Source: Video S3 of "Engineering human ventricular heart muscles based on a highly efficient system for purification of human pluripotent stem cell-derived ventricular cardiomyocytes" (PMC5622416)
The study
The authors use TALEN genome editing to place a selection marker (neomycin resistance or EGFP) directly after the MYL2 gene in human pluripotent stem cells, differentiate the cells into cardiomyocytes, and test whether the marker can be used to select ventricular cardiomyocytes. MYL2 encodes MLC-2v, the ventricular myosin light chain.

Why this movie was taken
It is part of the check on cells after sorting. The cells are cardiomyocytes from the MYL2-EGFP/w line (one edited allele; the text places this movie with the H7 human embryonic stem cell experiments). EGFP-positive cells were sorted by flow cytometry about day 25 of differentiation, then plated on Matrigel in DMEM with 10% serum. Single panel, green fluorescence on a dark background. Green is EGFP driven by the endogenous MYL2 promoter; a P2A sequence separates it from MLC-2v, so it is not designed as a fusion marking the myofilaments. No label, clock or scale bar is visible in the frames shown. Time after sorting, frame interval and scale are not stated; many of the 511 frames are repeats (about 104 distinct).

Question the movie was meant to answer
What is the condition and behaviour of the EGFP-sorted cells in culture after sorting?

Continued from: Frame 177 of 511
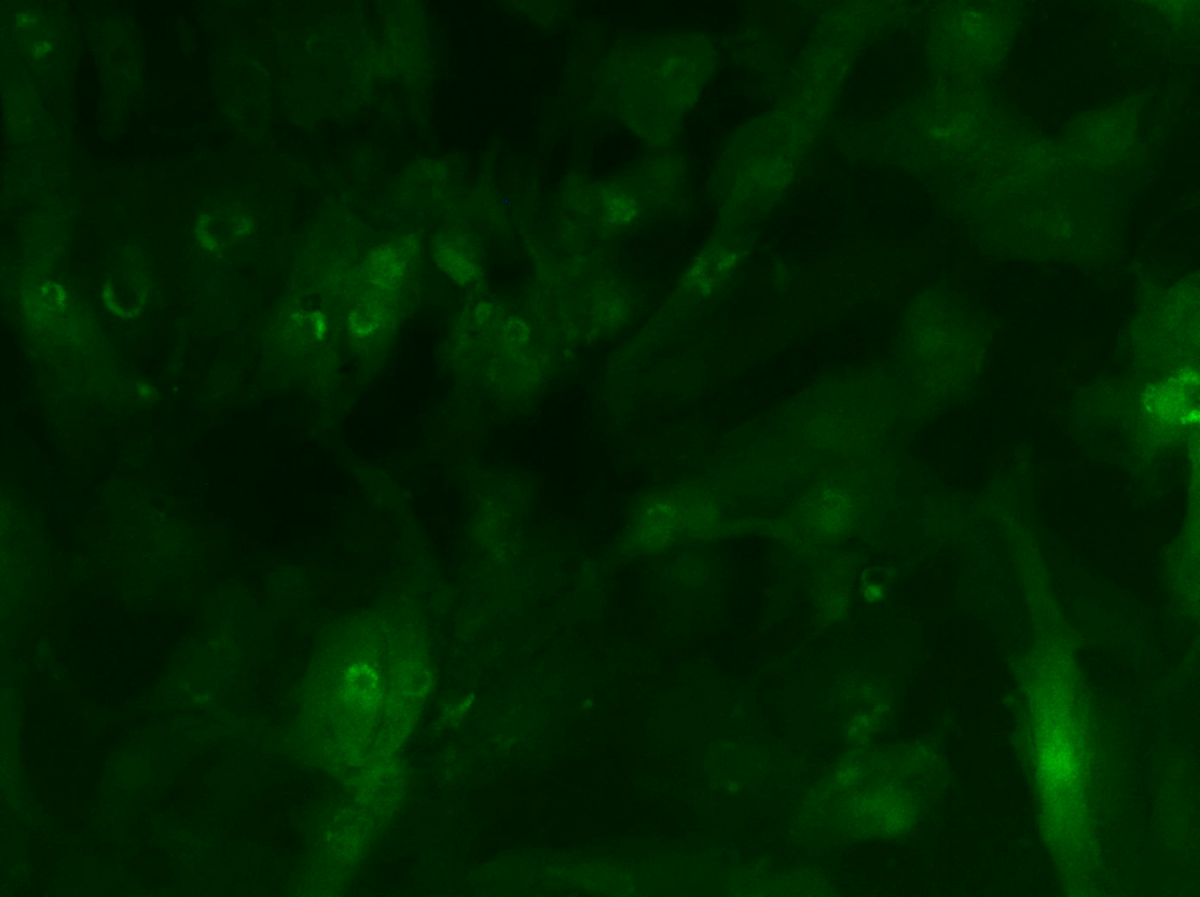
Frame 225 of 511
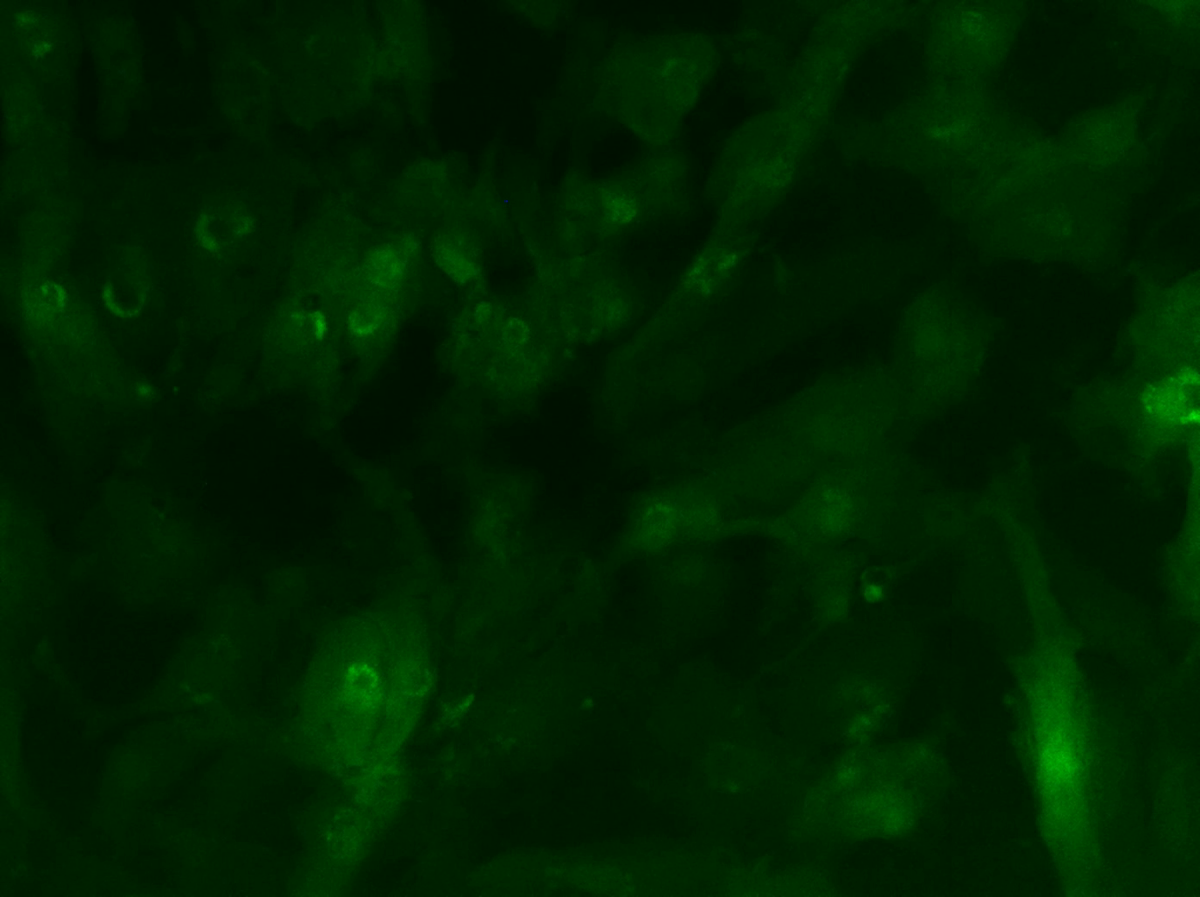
The cardiomyocytes continue to rest. Two further recorded images show the oval cell, the ring-bearing cells above it, the joined neighbours and the granular cell all in the relaxed shape, with no shift like those at frames 17 to 63. The oval cell's lengthwise folds blur toward a single groove and its marginal ring flattens, but neither its rings nor its outline moves, and such texture also changes while one recorded image is being repeated. It is therefore not evidence of myosin tension.

The pause has now lasted for several recorded images after one contraction of about three, so the cells are either slow to beat or have stopped; only another contraction could tell these apart. The tapered, EGFP-rich cell keeps its length.

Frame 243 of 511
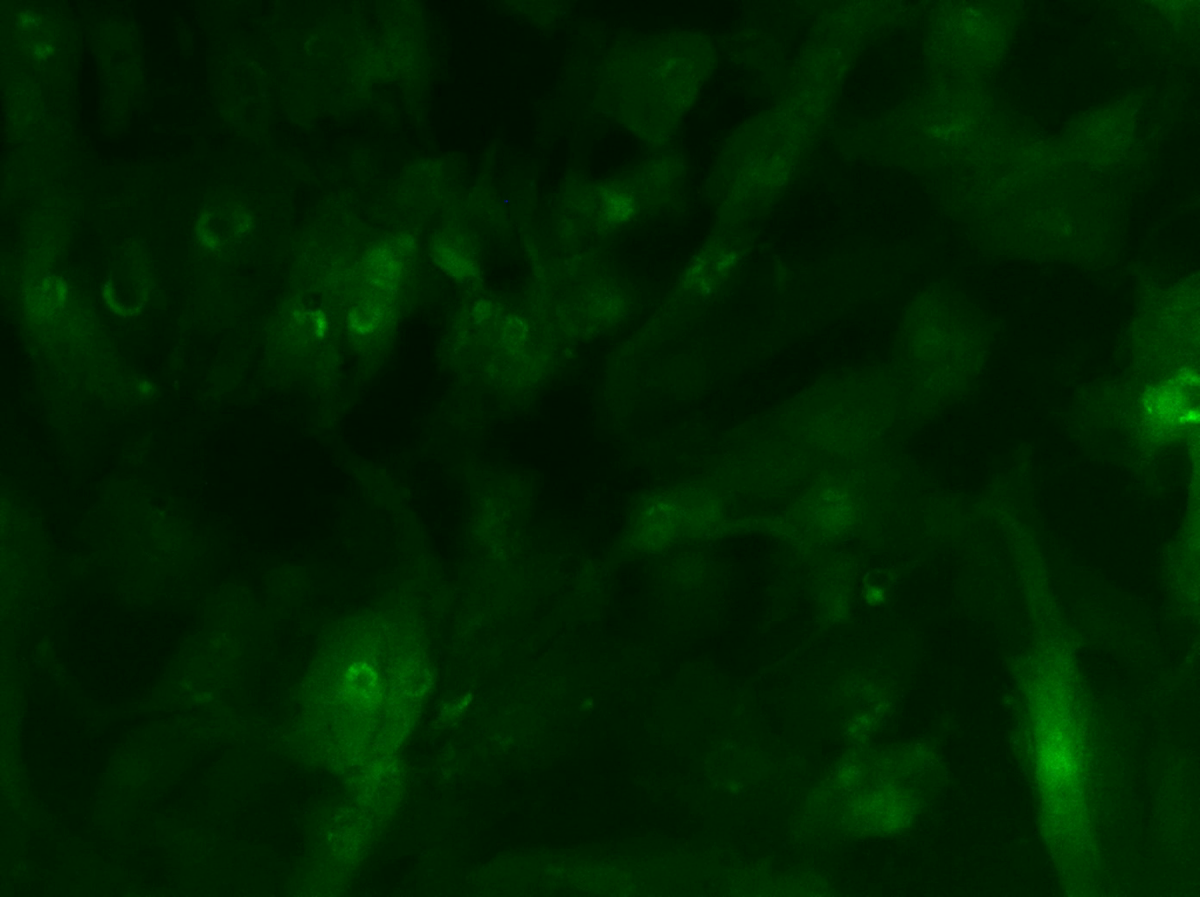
The cardiomyocytes contract again, after resting up to this point. In one step the crowded group is pulled toward the dim cells beyond it, the oval and elongated cells shift with it, the small ring below the joined neighbours moves the other way, and the granular cell's bright clump draws inward. Each goes in the direction it took at frame 41, and the movement is about three-quarters as large. Repetition of the same converging pattern means that the same cells are activated and the same anchors resist them, as expected of spontaneous beating.

The granular cell's interior again brightens, by roughly a tenth, which fits thickening as it shortens. The distant parts of the field move within the same recorded image, so they are activated close together in time, though conduction cannot be separated from mechanical pulling here.

The body of the tapered cell shifts slightly again, with little change in its length. The cells stay spread and EGFP-filled, with no new sign of damage.

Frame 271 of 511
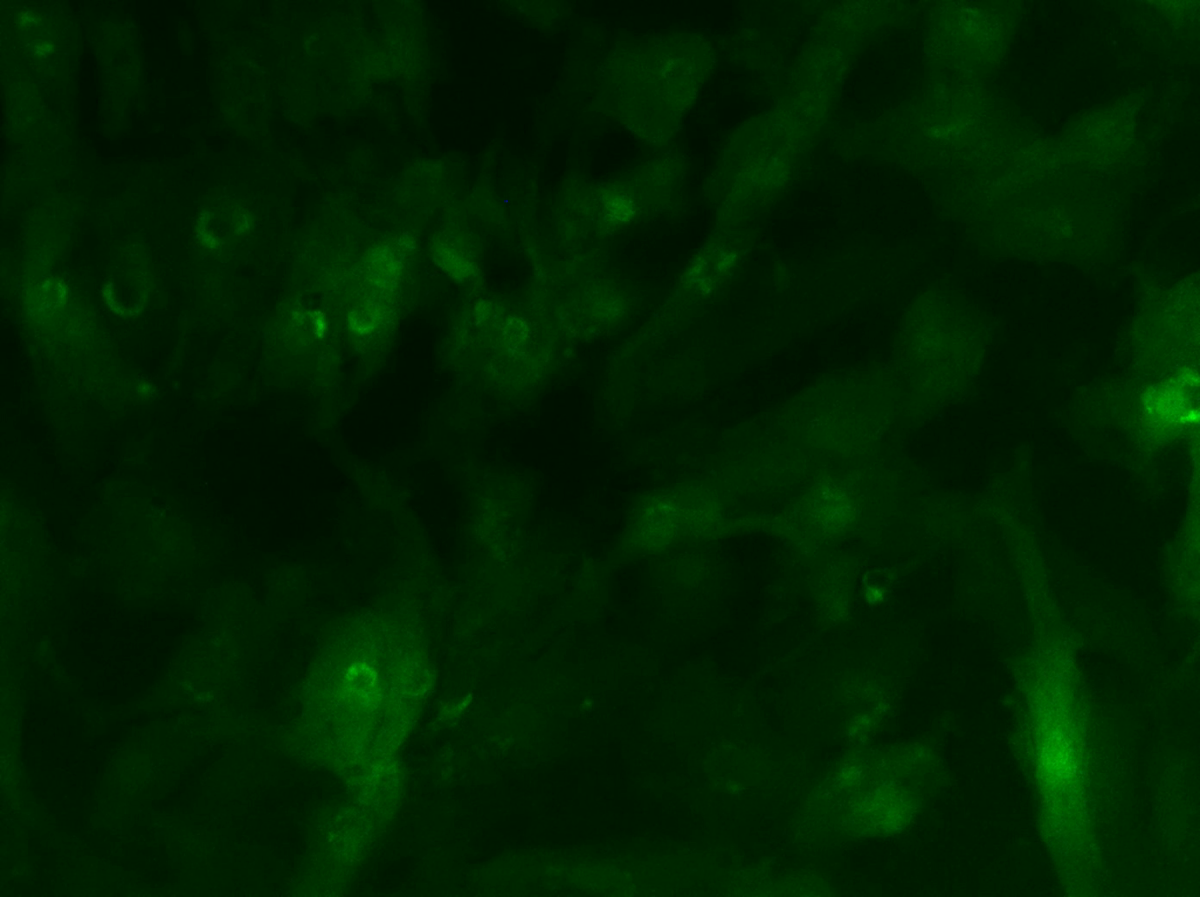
The cardiomyocytes begin to relax from the contraction at frame 243, unevenly. The crowded group gives back about a quarter of its displacement and the granular cell somewhat more, its interior dimming slightly as its clump starts to draw back. The oval cell and the elongated cell instead stay fully displaced, and the small ring below the joined neighbours is still well away from its resting place. Either some cells stop pulling earlier, because their calcium is removed sooner, or the oval and elongated cells are held by neighbours that are still tense; the movement alone cannot separate these.

The contracted shape has now lasted over two successive recorded images, so it is not a single-image flicker. The sorted cells remain attached, spread and EGFP-filled, with no new rounding or blebbing.

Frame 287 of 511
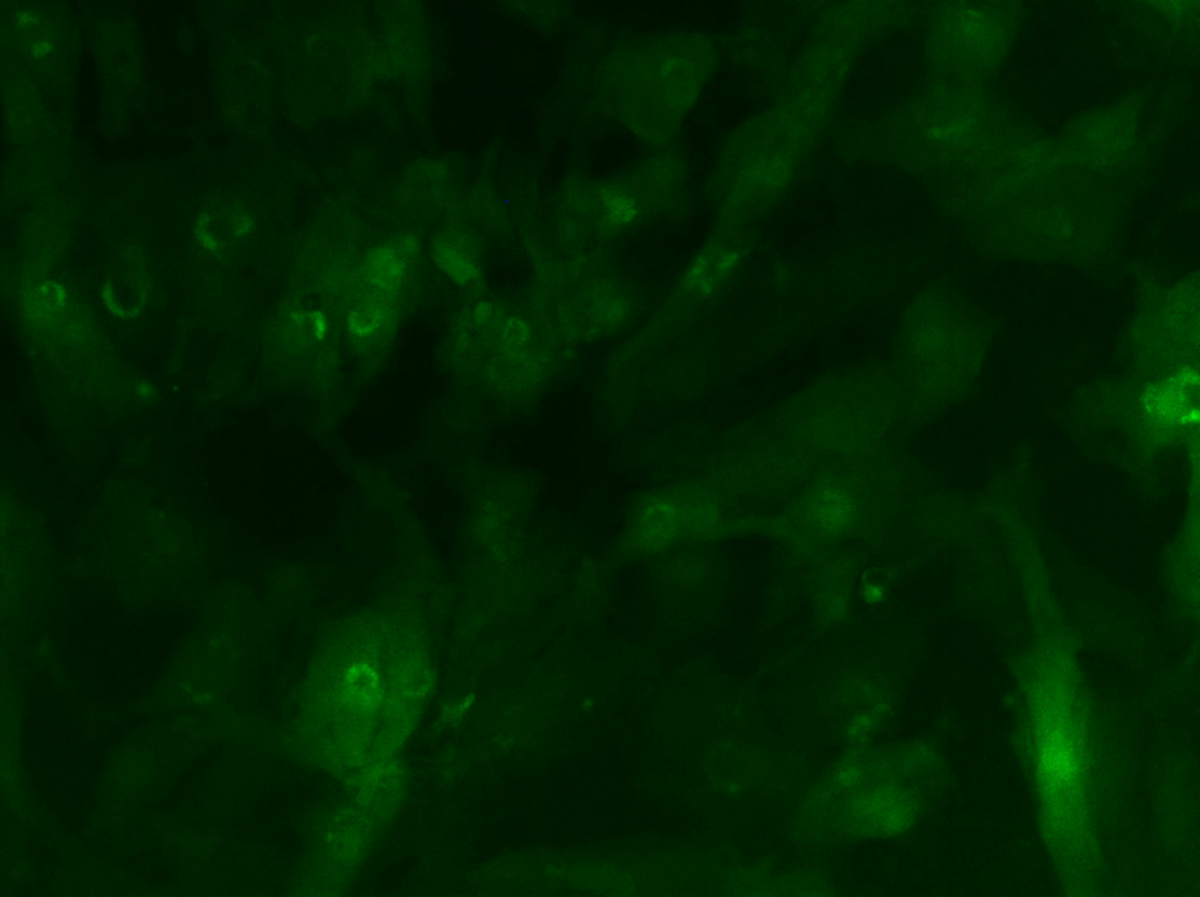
The cardiomyocytes relax, and the second beat is nearly complete. The rings and bright body of the crowded group, the oval cell with its central ring, and the elongated cell return almost to their resting places, and the granular cell's clump withdraws toward the field edge as its interior dims. As in the first relaxation, the small ring below the joined neighbours and the body of the tapered cell recover last. A second shift and return along the same paths makes focus or drift an untenable explanation, and fits calcium release and reuptake driving myosin on and off.

The wider spread of the oval cell's folds accompanies this return but also varies at rest, so it adds little. The tapered, EGFP-rich cell keeps its length and margin spikes, and all the cells stay attached and EGFP-filled.

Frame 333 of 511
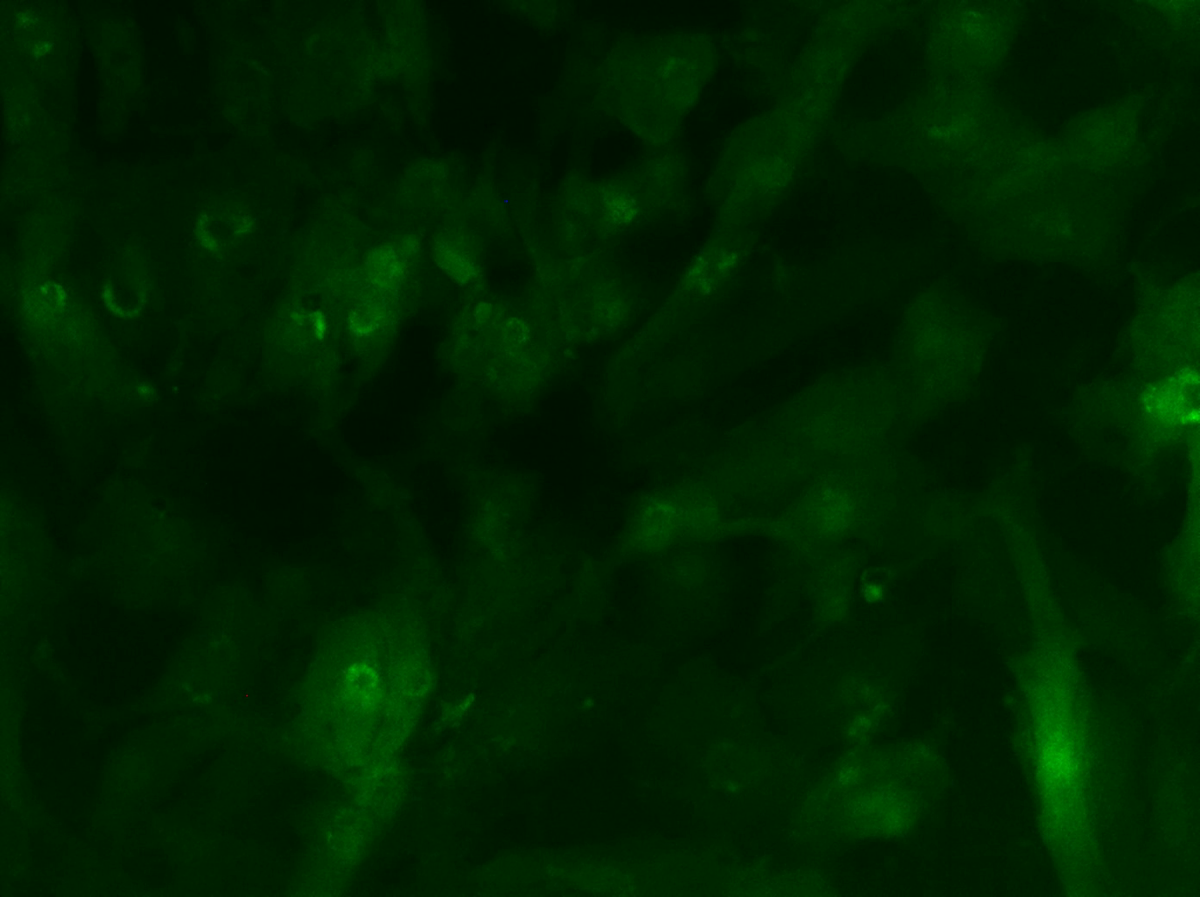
The cardiomyocytes are at rest after their second beat. The last residue of displacement, in the small ring below the joined neighbours and the tapered cell's body, disappears, and the crowded group, the oval cell and the granular cell stay in the relaxed shape. Complete recovery after both beats shows that tension does not accumulate from one to the next, so relaxation is adequate at this slow pace.

The oval cell's folds merge toward one groove and the granular cell's inner arc looks like separate granules, but neither cell moves. This is image texture rather than another contraction; in the real contractions the rings, the clump and the neighbours all moved. Steady EGFP shows only that the reporter is retained.

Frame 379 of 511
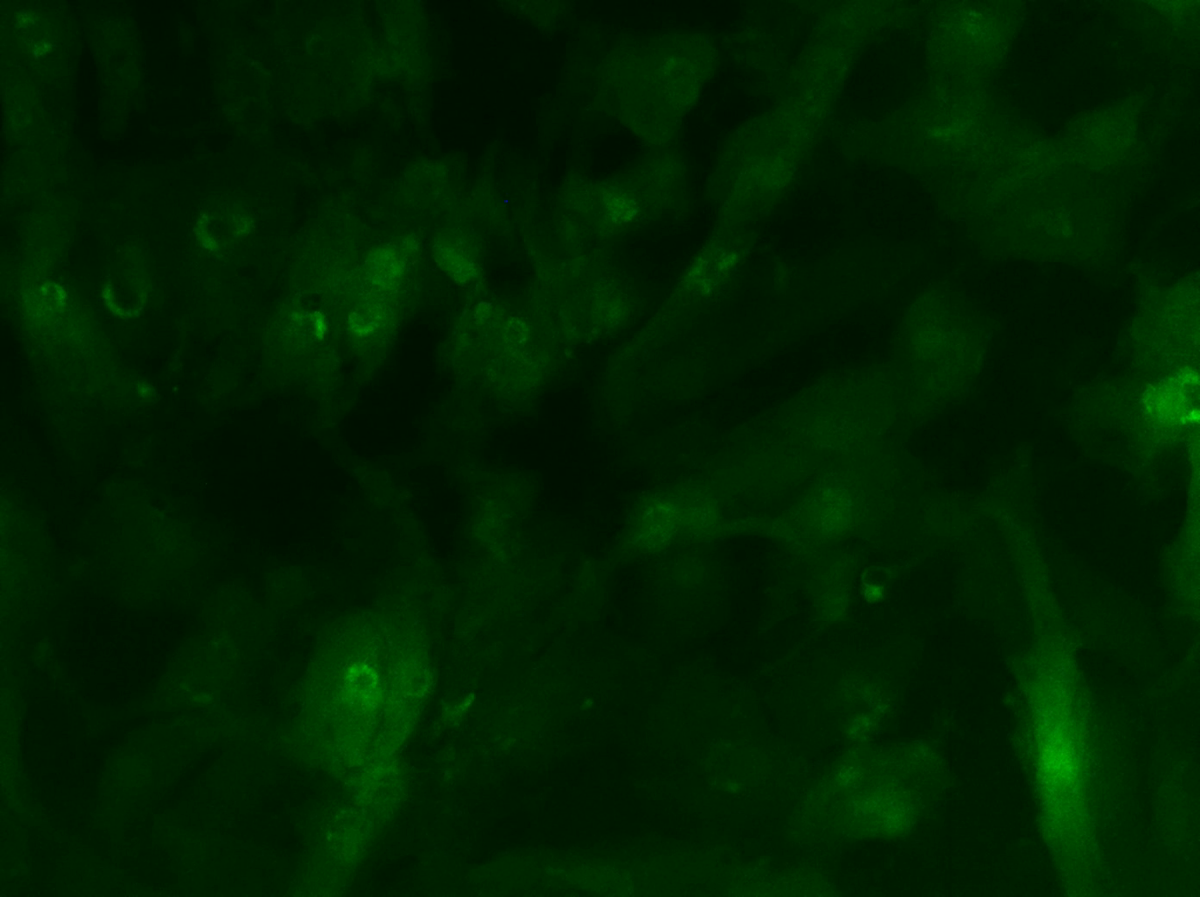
The cardiomyocytes remain relaxed between beats. No region repeats the movements seen at frames 41 and 243: the crowded group, the oval cell's central ring, the small ring below the joined neighbours and the granular cell's clump all keep their resting places, and the tapered cell keeps its length. As after the first beat, the pause outlasts the contraction, which is the pattern of a slowly firing preparation rather than of failing cells.

In the granular cell, the separate granules along the inner margin blur back into a continuous arc, while the hollow and the bright clump below it hold their places. Real vesicles would be unlikely to fuse and separate this way without moving, so small focus or compression changes are the better explanation. The cells remain spread and EGFP-filled.

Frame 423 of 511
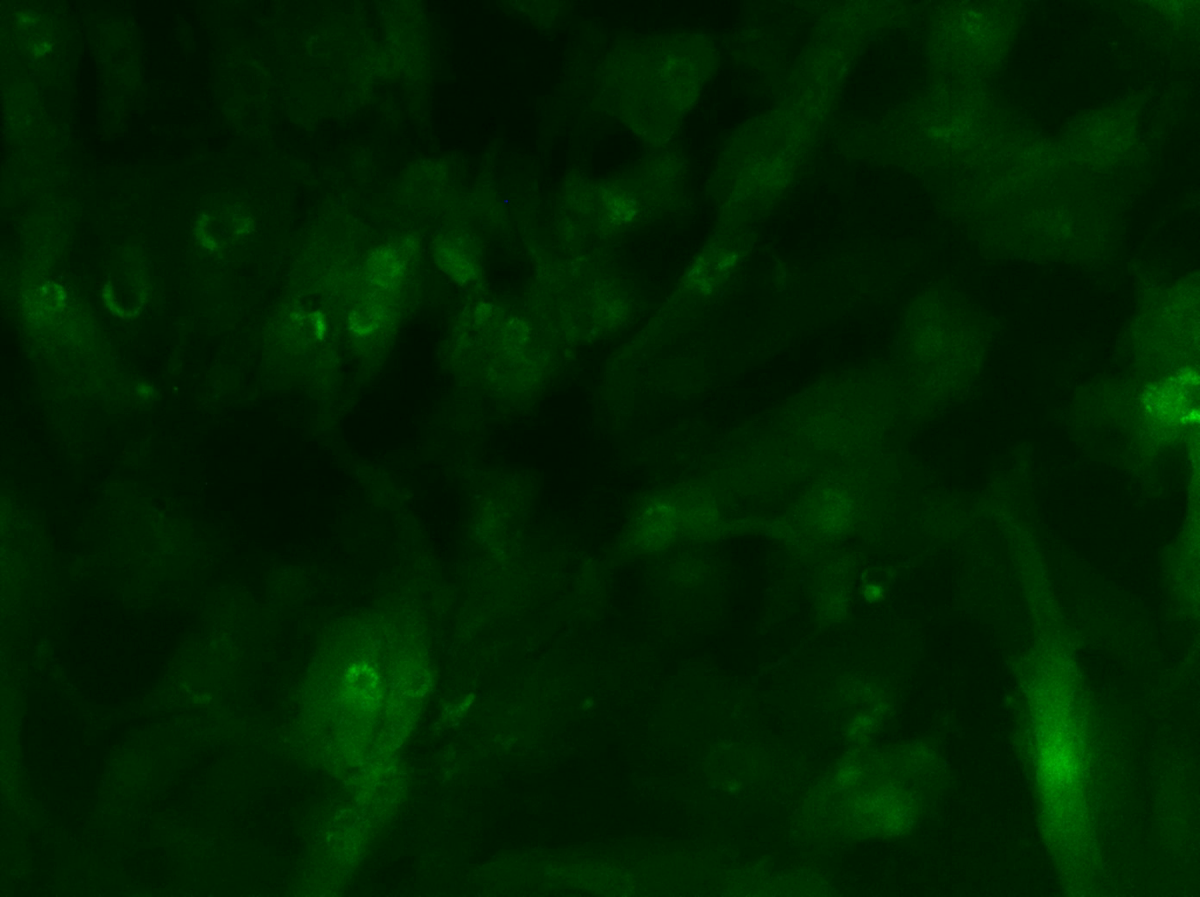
The cardiomyocytes stay relaxed. The tapered, EGFP-rich cell holds its length, width and margin spikes, the joined neighbours neither close up nor separate, and the crowded group and the granular cell keep their resting places. A contraction like those at frames 41 and 243 would have displaced all of these, so the cells are still in the long rest that follows the second beat and not contracting unseen within these images; a brief beat between recorded images remains possible.

Surface texture changes again without matching movement: granules and folds sharpen in some cells while spots and a ring soften in others. Image compression and cells at different heights explain this better than local tension. EGFP shows no sudden loss and no cell rounds up, consistent with continued survival after sorting.

